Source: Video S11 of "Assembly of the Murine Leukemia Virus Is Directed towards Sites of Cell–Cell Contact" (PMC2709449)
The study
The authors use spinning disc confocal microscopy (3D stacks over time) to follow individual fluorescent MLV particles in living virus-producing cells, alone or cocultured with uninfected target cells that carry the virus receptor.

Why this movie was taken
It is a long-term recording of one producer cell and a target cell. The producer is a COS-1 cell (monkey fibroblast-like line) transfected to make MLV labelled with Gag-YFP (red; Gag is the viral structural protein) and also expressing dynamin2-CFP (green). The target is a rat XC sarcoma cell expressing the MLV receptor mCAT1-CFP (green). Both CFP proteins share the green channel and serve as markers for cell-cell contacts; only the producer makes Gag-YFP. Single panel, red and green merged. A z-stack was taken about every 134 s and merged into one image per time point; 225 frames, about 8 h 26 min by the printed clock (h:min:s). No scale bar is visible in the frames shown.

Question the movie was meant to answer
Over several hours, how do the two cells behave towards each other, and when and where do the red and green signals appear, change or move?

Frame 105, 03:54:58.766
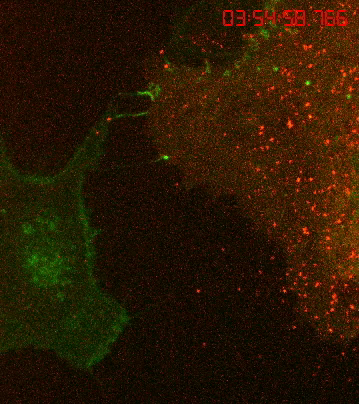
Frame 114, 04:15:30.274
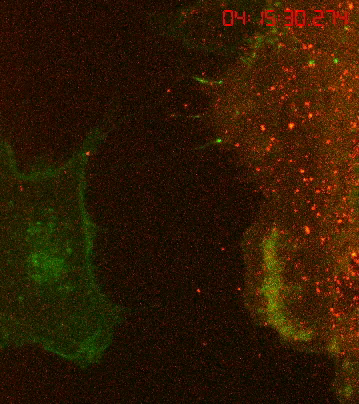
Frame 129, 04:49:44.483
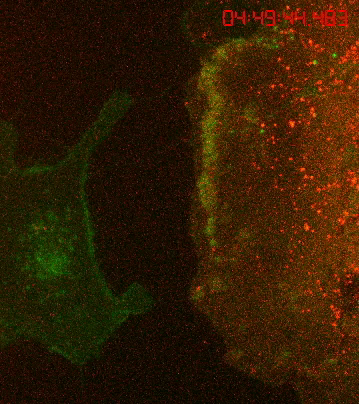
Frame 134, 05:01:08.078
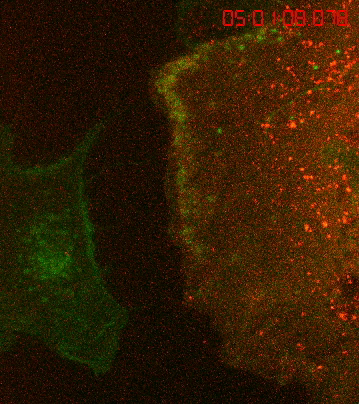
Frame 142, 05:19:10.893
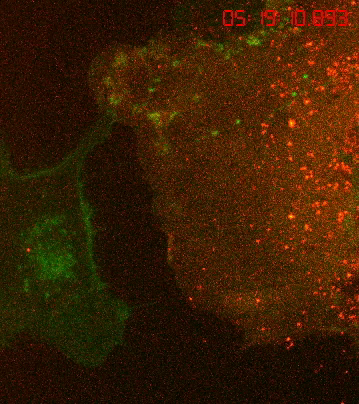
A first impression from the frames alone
The target retrieves a resting Gag particle from the gap after the contact has thinned. Frames: a Gag punctum rests in the gap until about 4:22, then moves in nearly equal steps along a thin CFP thread into the target's protrusion by 4:38. Two neighbouring puncta stay fixed. Established: receptor-bound MLV can move rearward along filopodia with actin flow. Inference: a particle released or left behind by the retreating producer stays available, and the target collects it over a thread that is barely visible. This would be a delayed transfer route that needs no live junction at the time. The pause before movement suggests a switch, such as release from a second attachment or restart of flow. Identity is inferred across 134 s gaps.

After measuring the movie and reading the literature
Target cell collects a virus left behind
In one event in one movie, a labelled virus particle that had sat still for about an hour and a half, mostly beneath the cell that makes the virus, was left on the dish when that cell pulled back, and then moved steadily along or close to a faint thread into the neighbouring uninfected cell.

What cannot be decided here comes first: the first step of the pick-up is not resolved at 134 s intervals, both cells' markers share one colour, and no control lacking Env, receptor or actin flow was available. The case is one event, 1 of 7 puncta followed in the gap beside the upper contact; four stayed and two vanished unexplained.

The movement itself is real. A Gag punctum sits at (172,115) in 40 of 40 frames, 78-117, about 89 minutes. For most of that time it lies beneath the producer's lobe; the lobe then withdraws and leaves it in the gap. So the pause noted by the first reader is the end of a long rest that began under the producer.

At frames 110-112 a bright CFP bridge crosses the particle, then slides away with the producer while the particle stays. CFP between particle and producer falls from 21.9 above control at frame 113 to background by 115. The particle leaves after frame 117 and takes seven steps of 7.5-9.5 pixels into the target's protrusion, roughly 0.85 um/min, while a neighbour at (185,104) holds still. Drift is excluded. Brightness is similar before and during motion, but it had halved between frames 113 and 114, for reasons not settled.

A faint thread reaches out from the target from frame 116 and remains after the particle has passed. It is short at 114-115, and its visible end stays about 15 pixels from the resting spot. The particle first moves sideways to the thread's line and then inward. A branch or sweep could explain this; neither is seen. Inside the target the punctum is lost after about frame 127.

The best account is that a particle stuck to the dish was collected by a target filopodium and carried rearward. Collection after visible contact is lost is supported for this one particle. The restart of flow, receptor binding, absence of any membrane tether, and infection are untested. The chief rival is that it was already bound to the target's fibre, which sprang free of the producer.

The source paper describes transfer along bridges and says loss of contact stops it; its Fig. 12 wave-2 merge ends at frame 118, as this motion starts. Rearward transport at 2.2 um/min and recruitment of matrix-bound papillomavirus are known; two MLV papers could not be opened. What is left as new is one producer-deposited retrovirus particle collected after separation. The other movies gave no test.

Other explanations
1. The particle was already bound to the target's fibre and moved when that fibre lost its anchor in the producer. For: at f110-112 a bright CFP bridge crosses the particle; the brightness drop follows as that bridge leaves. Against: it was fixed from f78 while the bridge slid past; target-side green (x 150-167) is zero from f113. Partly merges with the best account. About 0.2.
2. Still tethered to the producer by membrane too faint to see. For: thin threads are near the detection limit. Against: link signal at background by f115 and motion away from the producer. About 0.08.
3. Wrong linkage. For: brightness halves one step before, at f113-114. Against: the rest spot empties exactly when the track starts, brightness then matches, chance density is low. Below 0.05.
4. Drift or focus. Against: (185,104) does not move. Below 0.01.
5. Sub-mechanism: whole-fibre retraction rather than flow along a fibre. Against: thread still seen beyond the particle at f120-127, though a second fibre is possible. About 0.2.

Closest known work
Nearest, opened in passages: PMC2518865. HPV-16 moves along filopodia and retraction fibres at 2.2 +/- 0.8 um/min with actin retrograde flow, with short stationary periods possibly due to matrix; its introduction says directed rearward movement was described earlier for MLV. Same: directed transport to the cell body. Differs: added non-enveloped particles, no producer cell, faster.
PMC13271742, passages read: matrix-bound HPV pseudovirions are recruited to the cell body within 15 min after an actin block is released, filopodial transport cited. Same: substrate-held virus actively collected. Differs: virus, added inoculum, fixed samples.
PMC2709449 (source, opened): MLV moving along live bridges.
What is left as new: one retrovirus particle deposited by a producer and collected after the visible contact was lost.
Not available: PMC2171413 and PMC2628976, recalled as MLV surfing and cytoneme papers, could not be opened, so the nearest MLV work is untested. PMC3369929 and PMC4785137: search openings only.

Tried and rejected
A first automatic search for rest-then-move tracks returned nothing because dense noise detections stole links. With a higher threshold and optimal assignment it found this event and many puncta that stayed; of two other apparent moves, (198,123) coincided with the producer's return and (203,73) was not checked further. S12 green was too blocky to test the thread, so S11 green was used. The thread search is not usable at f108-110, where its empty-gap control was also high or the tip was misplaced, and at f123 it chose a different line. Two vanishings, (166,118) at f190 and (168,90) at f126, were not counted as repeats because no motion into the target was caught; they could be loss from the dish or fast pick-up.

